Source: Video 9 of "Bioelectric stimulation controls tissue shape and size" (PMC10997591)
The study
The authors apply direct-current electric fields to hollow 3D epithelial tissues grown in hydrogel (mainly MDCK kidney cysts, also mouse intestinal organoids), film them live in a stimulation bioreactor, and ask how the field affects them.

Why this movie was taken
It tests a different tissue model for comparison with MDCK cysts: hollow (lumenized) spheroids of human induced pluripotent stem cells, grown in Matrigel. The cells express GFP-tagged beta-actin (left panel, green); nuclei are stained with Hoechst 33342 (right panel, blue here, called cyan in the caption). Both panels show the same field of view. 40x confocal imaging, 2.5 min per frame; the printed clock runs from 0 to 40 min. Scale bar 50 µm. A label gives the field state: "Field OFF" in the first frame, and "Field <-- (12mA)", called high current, by the last. The printed arrow points left, while the caption's generic label is "Field ->", so which side faces the cathode is unsure.

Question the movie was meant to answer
What, if anything, happens to the size, shape and cell arrangement of these spheroids during electrical stimulation, and does it differ between their two sides?

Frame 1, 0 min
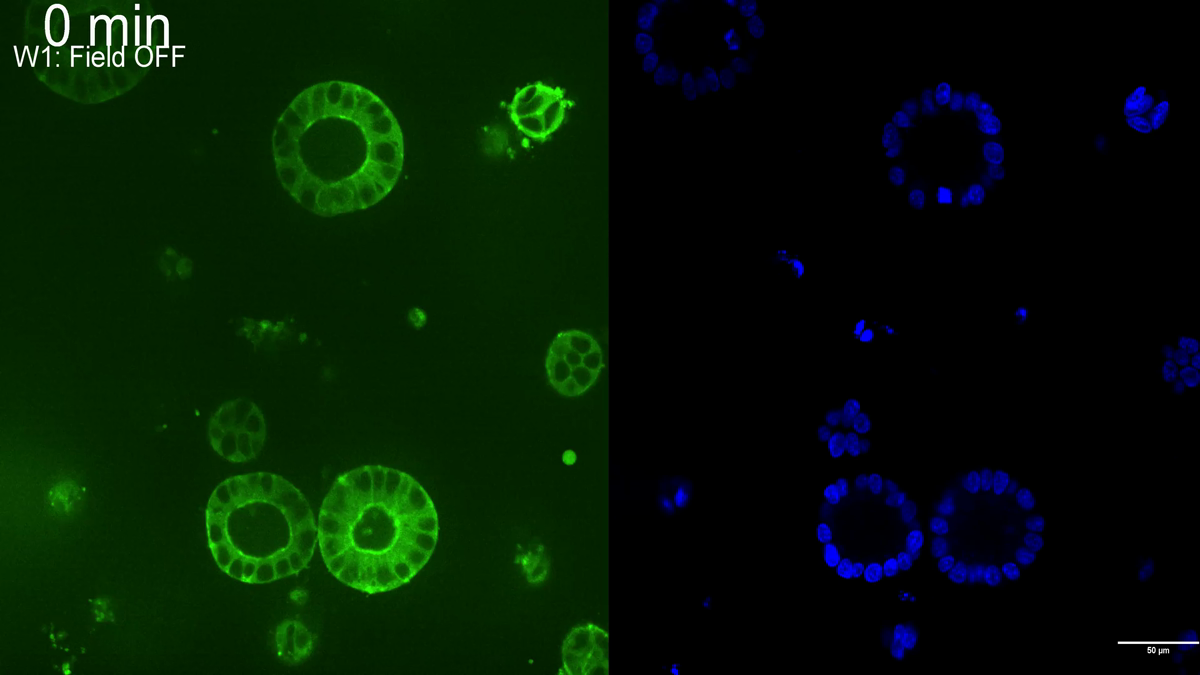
Human iPSCs in Matrigel organise into hollow spheroids, each a single layer of polarised cells sealed around a fluid-filled lumen. Three large ones are cut through the middle here, two of them touching. Beta-actin-GFP outlines the lateral borders and is strong along the inner, apical face, where actin normally supports microvilli and the junctional belt; Hoechst-stained nuclei form a ring toward the outer, basal side, so the cells are tall and clearly polarised. Lumen size generally reflects fluid transport against actomyosin tension, but epiblast-type lumens were found to hold almost no hydrostatic pressure, unlike MDCK cysts (PMC12238380), so these may be less ready to inflate. An applied field could disturb ion and water flow, cell volume or the cytoskeleton, and could do so differently on the two sides facing the electrodes.

With the field off, this is the baseline: outlines are nearly circular, about 83 µm across in the upper spheroid and 69 and 78 µm in the pair. The pair's walls are roughly even, but the upper spheroid already has a thinner left wall (about 17-18 µm) than right wall (about 23 µm). The right-hand member of the pair has taller cells (about 26 µm) and a narrower lumen containing some actin-positive material, perhaps shed cell debris. A rounded cell with compact, bright chromatin in the upper spheroid is probably dividing. Smaller clusters show no lumen in this plane, either because they are immature or cut off-centre, and scattered fragments with condensed DNA are probably dying cells.

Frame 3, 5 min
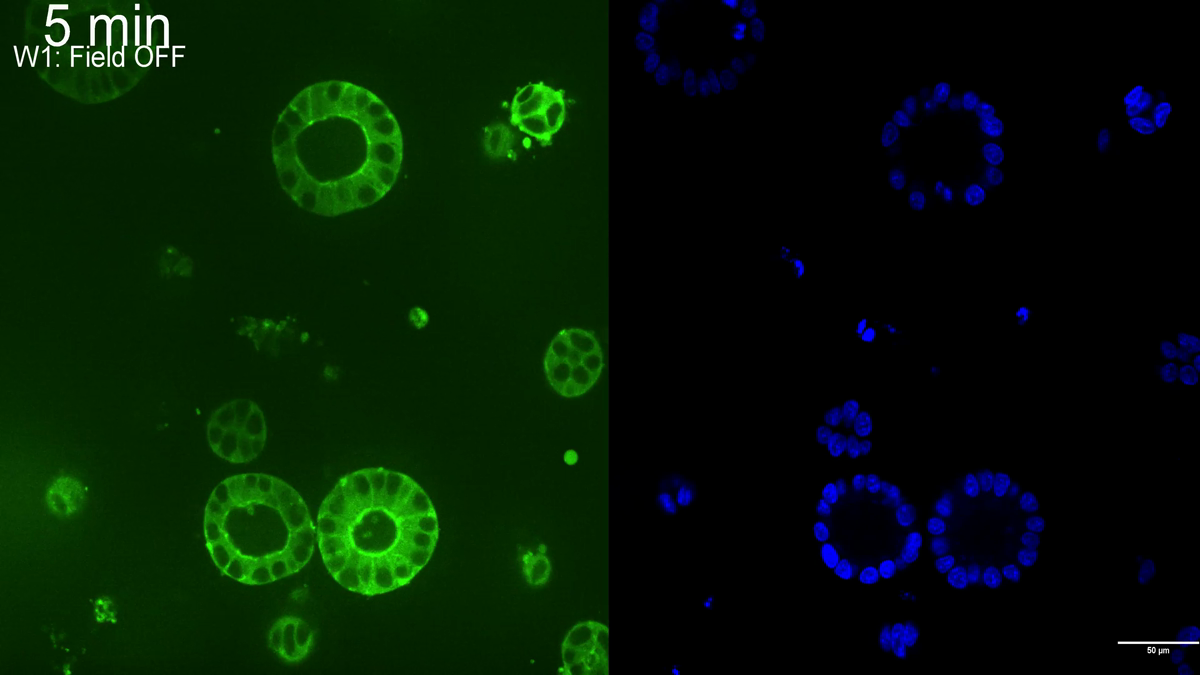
The spheroids hold their size and shape with the field still off, so this interval extends the baseline. Outer diameters and lumens of the three large spheroids change by about 1% or less, and each lumen keeps its place: near the centre in the pair, and slightly toward the thinner left wall in the upper spheroid. The forces setting lumen shape therefore seem balanced on this timescale. The inner actin-lined face of the left member of the touching pair becomes a little more uneven, probably from local apical bulging or a slightly different optical section.

The clearest activity is in the lower wall of the upper spheroid. There the compact chromatin shrinks and then appears as two small neighbouring masses, while the rounded cell outline is lost. This fits chromosome separation in the probable dividing cell noted earlier, although a small focus shift, which also brings other nuclei in and out of view, could contribute. Such division is ordinary turnover in proliferating iPSCs, not a field response.

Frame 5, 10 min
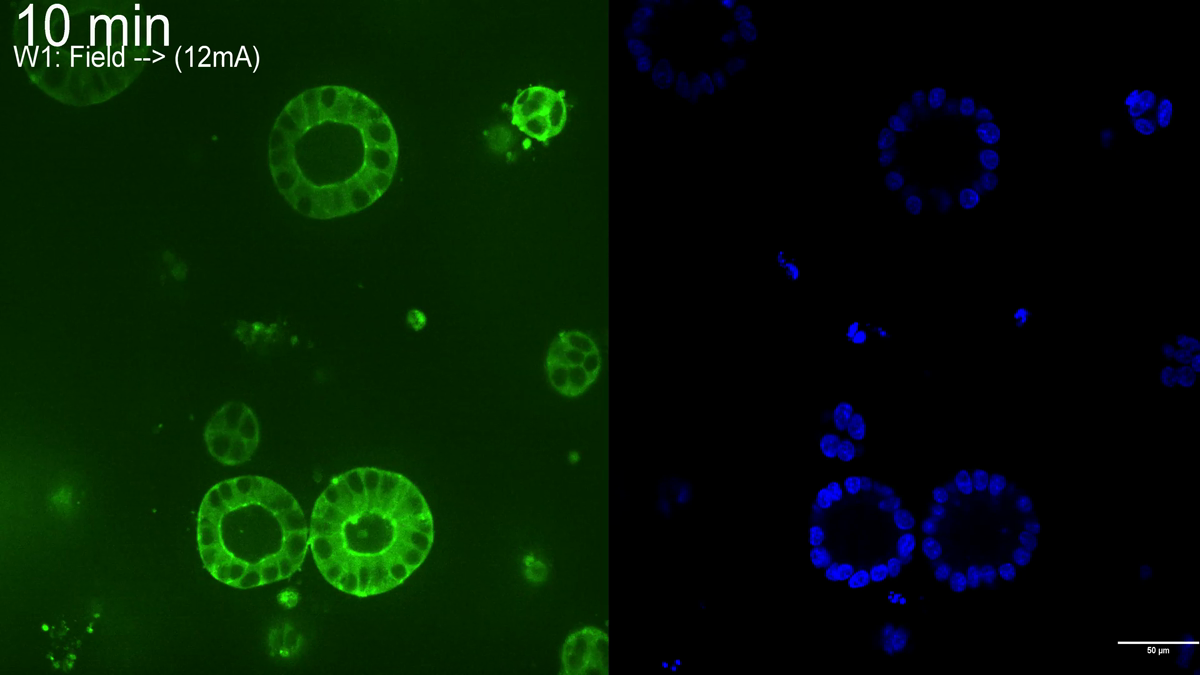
The field is now on: the label changes by the 7 min time point, so the spheroids have had only a few minutes of current. They show no swelling or collapse; outer diameters stay within about 2% of baseline and the actin-lined apical faces remain continuous. A small asymmetry may be starting. The left wall, at the arrow's tail, is about 1 µm thicker in the upper spheroid and the left member of the pair than just before, and both lumens have moved about a micrometre toward the arrowhead relative to the outer boundary. Uneven cell swelling or cell repacking could begin this way, but one time point is weak evidence, because the optical section shifts at the same moment and nuclei drop out of the small clusters.

The gel and its contents also move against the arrow soon after the current starts, between 7 and 10 min. Debris toward the left moves about 6 µm, the touching pair about 3.5 µm and debris near the right edge only about 1 µm. Passive debris moving most points to Matrigel deforming or being displaced, not to migrating cells.

The putative dividing chromatin in the upper spheroid has faded from this plane, so completed division remains unconfirmed.

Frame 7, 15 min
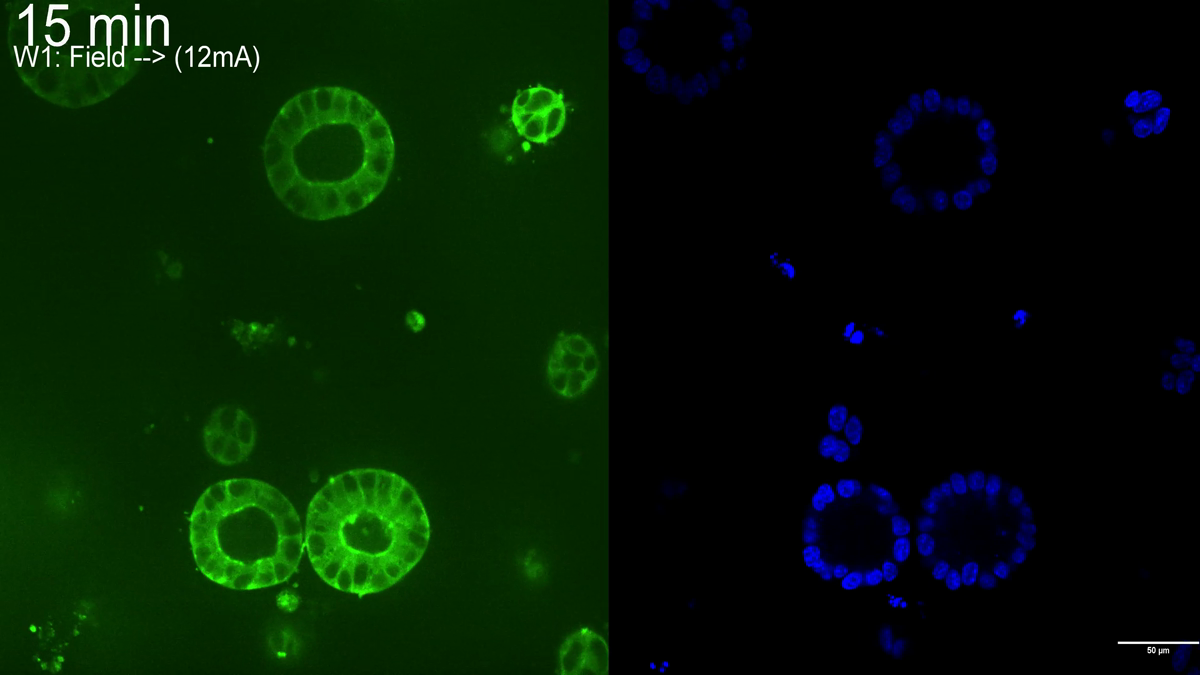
The lumens move off-centre after roughly eight minutes of current, although the spheroids do not inflate. In the left member of the pair the wall at the arrow's tail reaches about 18.5 µm, from 16 just before the field, while the opposite wall thins from about 15.5 to 14. In the upper spheroid the tail-side wall grows from about 17 to 20 µm and the opposite wall falls from 22 to 19. The right member's lumen also moves about 2 µm toward the arrowhead. Outer diameters change by about 2% or less and the lumens keep their size, so cell height seems to be redistributed between the two sides, rather than fluid accumulating in the lumen.

Field-driven swelling of the cells on one side is possible, as is cell repacking around the wall. A focus change contributes, but the small cluster above the pair keeps the same four nuclei in view while the offset grows, so it is unlikely to be the whole cause.

The spheroids keep moving slightly against the arrow, and nearby dead-cell debris moves with them. Movement is almost absent at the right, so the Matrigel is probably still deforming and carrying them; this is not evidence of electrotaxis.

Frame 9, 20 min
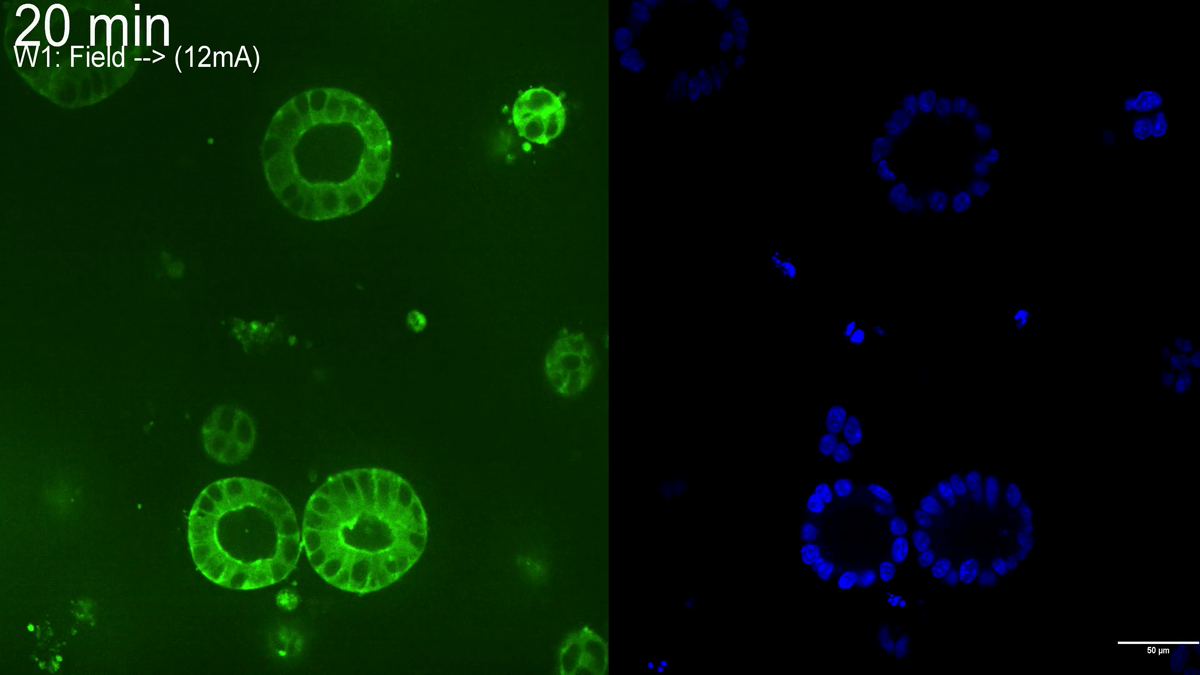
After about 13 minutes of current the spheroids still do not inflate, but the side-to-side asymmetry keeps growing. The left member's tail-side wall is now about 19.5 µm against 14 µm opposite, and the upper spheroid, whose right wall began as the thicker one, now has a slightly thicker left wall. All three lumens lie about 2-3 µm toward the arrowhead. Lumen sizes and outer diameters barely change and the apical faces stay continuous, which fits cells on the two sides gaining and losing height within an intact epithelium. Small neighbouring clusters near the pair now hold a steady section, so refocusing explains this poorly.

In the right member, nuclei in the upper and upper-left wall look more crowded and elongated along the apical-basal axis, while those on its right flank are dimmer and hug the basal edge. That is consistent with cells packing taller away from the arrowhead side.

In the upper spheroid's thickening left wall, one nucleus has condensed into a bright, curved mass inside a pale, enlarging cell. Entry into mitosis would do this, as would chromatin collapse in a stressed cell.

The pair shifts about a micrometre against the arrow while most debris stays put. Matrix deformation explains this less well than before, but the shift is too small to call electrotaxis.

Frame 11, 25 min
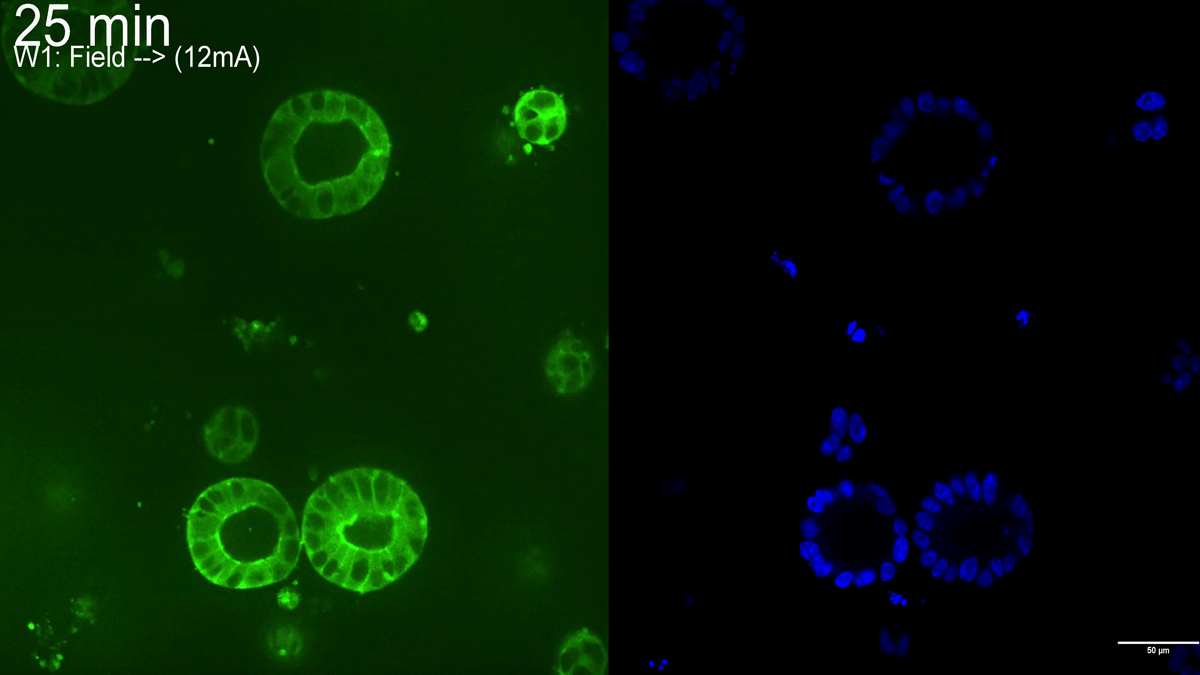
The asymmetry in the epithelium is now obvious after about 18 minutes of current, still without inflation. The left member of the pair shows it most cleanly: the wall at the arrow's tail is about 21.5 µm and the opposite one 12.5 µm, from nearly equal before the field, and its lumen has moved about 5 µm off-centre without changing size. In the upper spheroid the lumen becomes angular and extends toward the arrow-facing flank, where the wall thins locally. The right member's arrow-facing wall has also thinned, from about 26 to 22 µm, and its lumen is displaced the same way. Three spheroids moving together and steadily since the field came on make a field response likely. Field-driven ion and water flow could swell one side, or cells could pack there; volume is not measured.

At the upper spheroid's thinned flank, a bright actin focus lies beside small, compact nuclear profiles, suggesting local apical contraction around a dying or dividing cell. In its opposite, thickened wall the pale cell with condensed chromatin has become larger and rounder, as in mitotic rounding, though osmotic swelling would look similar and no chromosome separation is clear. The right member keeps its crowded, elongated nuclei on the upper-left side.

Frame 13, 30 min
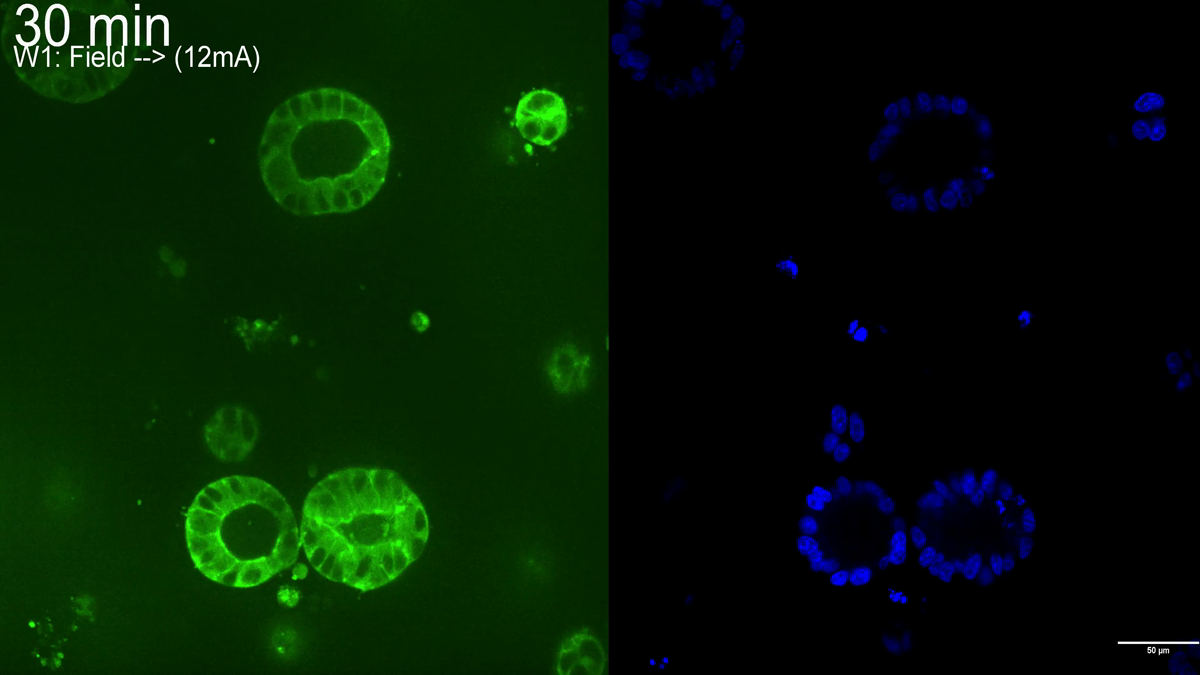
The right member of the pair now reorganises most visibly: by 27 min its lumen draws out to actin-rich points toward its neighbour and toward its upper-right wall, then becomes irregular and slightly smaller, and by 30 min the wall beside the neighbour holds fewer nuclei, with more crowded above and below. Its outer size barely changes, so cells are probably bulging or repacking inward. The body of its lumen still lies toward the arrowhead; only the pointed extension faces the other way, so it does not contradict the shared displacement. Small clusters near the pair keep nearly the same section through this interval, which makes a general focus shift an unlikely explanation, although the spheroid itself could rotate.

The left member reaches about 22 µm at the arrow's tail against 12 µm opposite, and the upper spheroid about 21 against 15, fitting side-specific cell heightening with steady lumen size. In the upper spheroid's thick wall the condensed chromatin has dimmed while its pale cell stays large and round.

Small, bright chromatin fragments appear in the right member's upper-right wall, probably from a dying cell. The chromatin beside the upper spheroid's actin focus remains compact and lobed, fitting apoptosis better than division.

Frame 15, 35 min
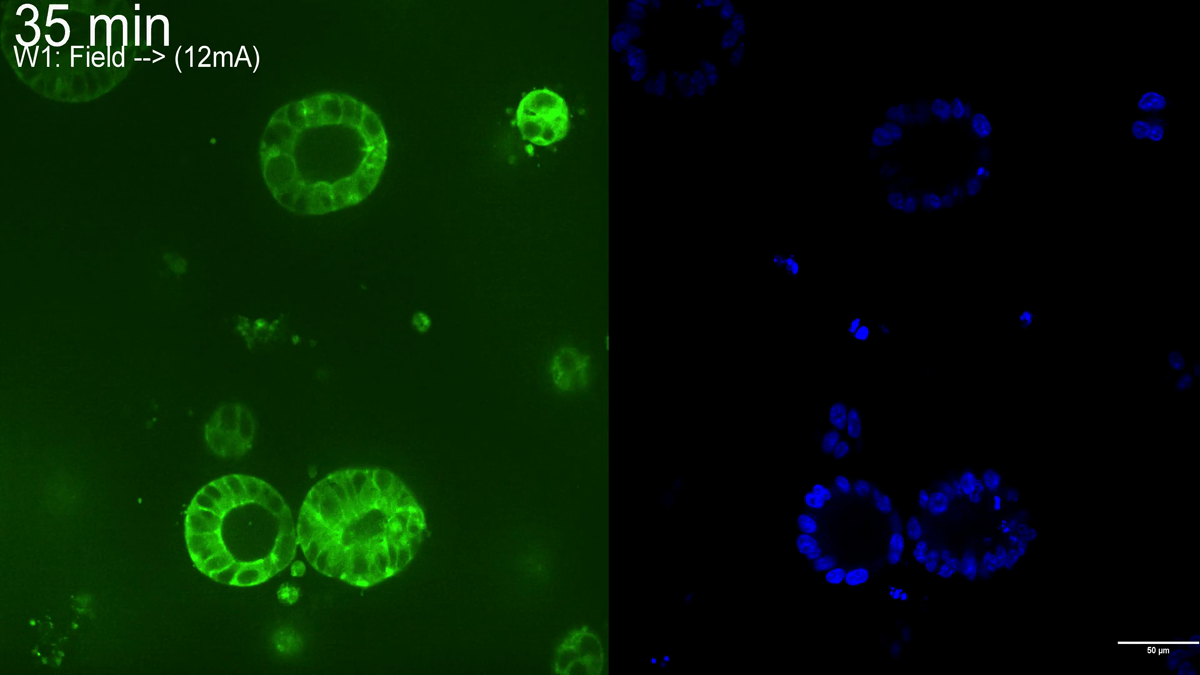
The right member of the touching pair is losing order on its arrow-facing flank. By 32 min that wall already looks uneven, and by 35 min its tall cells have given way to small, rounded, actin-rich profiles with a bumpy outer edge. Its nuclei dim and shrink, while bright chromatin fragments spread down the flank, fitting apoptosis or local damage. The opposite side stays tall and crowded, and the lumen narrows to a short slit near the damaged side. No other spheroid shows comparable damage.

Enlarged, pale, rounded cells now stand out in walls away from the arrowhead: one about 18-20 µm across in the upper spheroid's left wall, with only a faint nucleus, and another in the right member's upper-left wall whose nucleus is starting to condense. Osmotic swelling is one explanation and mitotic rounding another; fading or condensing chromatin alone cannot separate them.

The left member stays sealed-looking with a steady lumen, yet it is strongly lopsided, about 23 µm at the arrow's tail and 12 µm opposite. The upper spheroid shrinks by about 3% while bright actin patches gather in its upper and arrow-facing walls, perhaps cortical contraction. Nearby small clusters hardly change, so these events are not simply a focus shift.

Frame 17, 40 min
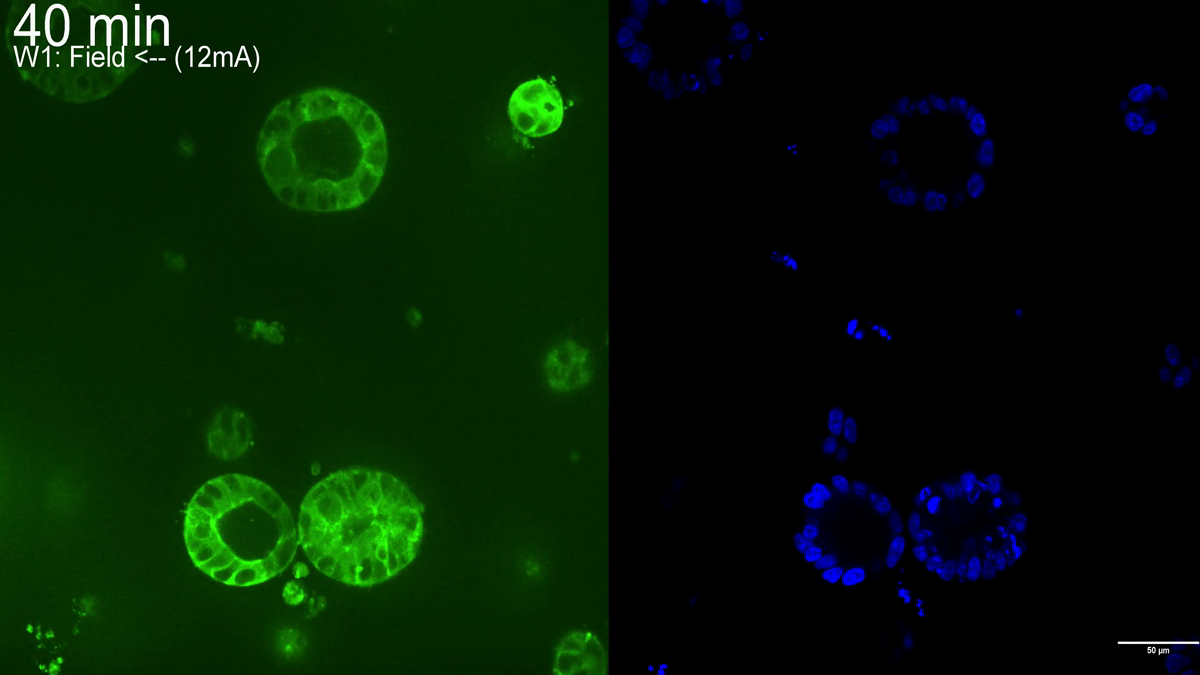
The field has just reversed, less than about three minutes earlier, and the epithelium still carries the asymmetry built up before the switch. In the left member of the pair the wall that the arrow now points toward is about 22.5 µm against 11 µm opposite, and in the upper spheroid about 23 against 17.5. In this study's MDCK cyst filmed through a reversal, the thick wall took about 15-30 min to change sides, so nothing visible is expected here yet. That cyst thickened at the arrowhead, however, whereas these iPSC walls thickened at the arrow's tail.

The right member's lumen narrows to a small patch while its outer diameter holds, consistent with cells filling the interior without tissue swelling. Its flank looks smoother in this section, but the damage has not gone: compact chromatin is brighter and more widespread, on that flank and elsewhere in the wall. The nucleus of its enlarged upper-left cell is now a dense, compact mass, fitting cell death or mitosis. Bright actin patches persist in the upper spheroid beside intact cells.

Debris and small clusters also change, so a shifted section probably explains part of the difference, including some lumen loss. Objects near the right edge jump about 6-8 µm while the large spheroids hardly move, so the gel again deformed unevenly, this time as the field reversed.

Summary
Human iPSCs form hollow spheroids, with tall polarised cells sealing a lumen behind an actin-rich apical face. With the field off (0–5 min), size, shape and lumen position were steady; the upper spheroid's left wall was already the thinner one. A division suspected in the upper spheroid was never confirmed.

The field came on by 7 min. As it started, the gel moved against the arrow and the focus shifted. From about 10–15 min all three lumens moved steadily toward the arrowhead. In the left member of the pair and the upper spheroid, the wall at the arrow's tail thickened while the opposite wall thinned. From about 27 min the right member's lumen became irregular, then narrowed, and its arrow-facing flank lost order as chromatin fragments appeared. Large, pale, rounded cells appeared in walls away from the arrowhead. The field reversed just before 40 min, too late to show a response. No spheroid inflated.

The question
The movie largely answers it. Outer diameters hold within about 5% from 0 to 40 min and near-circular outlines persist, so there is no gross inflation or collapse. The two sides do come to differ. In the left member the tail-side wall grows from about 15 to 22–23 µm and the opposite wall falls from about 16 to 11, with the lumen about 7 µm off-centre at constant size. In the upper spheroid they go from about 17 to 22 µm and from 23 to 15–18, reversing its starting asymmetry. The change is flat before the field and progressive after it, and continues while a small neighbouring cluster keeps the same section, so a field response is likely. With three spheroids, one plane and only a short field-off baseline, it is not proven. The right member mainly fills inward. The cathode side and the effect of reversal remain unresolved.

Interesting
1. One wall thickens as the other thins, with constant lumen size and no outer growth. Cells may be exchanging height or volume across the spheroid. Epiblast-type lumens were found to have negligible pressure, unlike MDCK cysts (PMC12238380), which could help explain asymmetry without inflation. Two MDCK movies from this study thicken at the arrowhead, whereas these thicken at its tail, so the side may depend on cell type if the arrows mean the same. Confidence is high for the asymmetry and low for the mechanism. Single-cell volumes, ion-transport or myosin inhibitors, marked electrodes and longer reversals would separate the explanations.

2. The right member loses most of its lumen in this plane while keeping its diameter, and condensed chromatin spreads through its wall by 37–40 min. Enlarged rounded cells, in it and in the upper spheroid, show condensing or fading nuclei. Leakage, inward bulging, osmotic swelling, mitosis and cell death all remain possible. Confidence is moderate for damage and low for cause. Z-stacks with a luminal dye, a junction marker, mitotic and caspase reporters, and sham controls would test it.

3. The large spheroids end about 8–13 µm left of their start, farther than a small cluster and debris beside them (about 4–7 µm). Much of the shift comes as the field starts and is shared with debris, so gel deformation contributes; the slower later part is not shared. Confidence is moderate for the difference and low for electrotaxis. Beads in the Matrigel and fixed spheroids would separate passive from active movement.

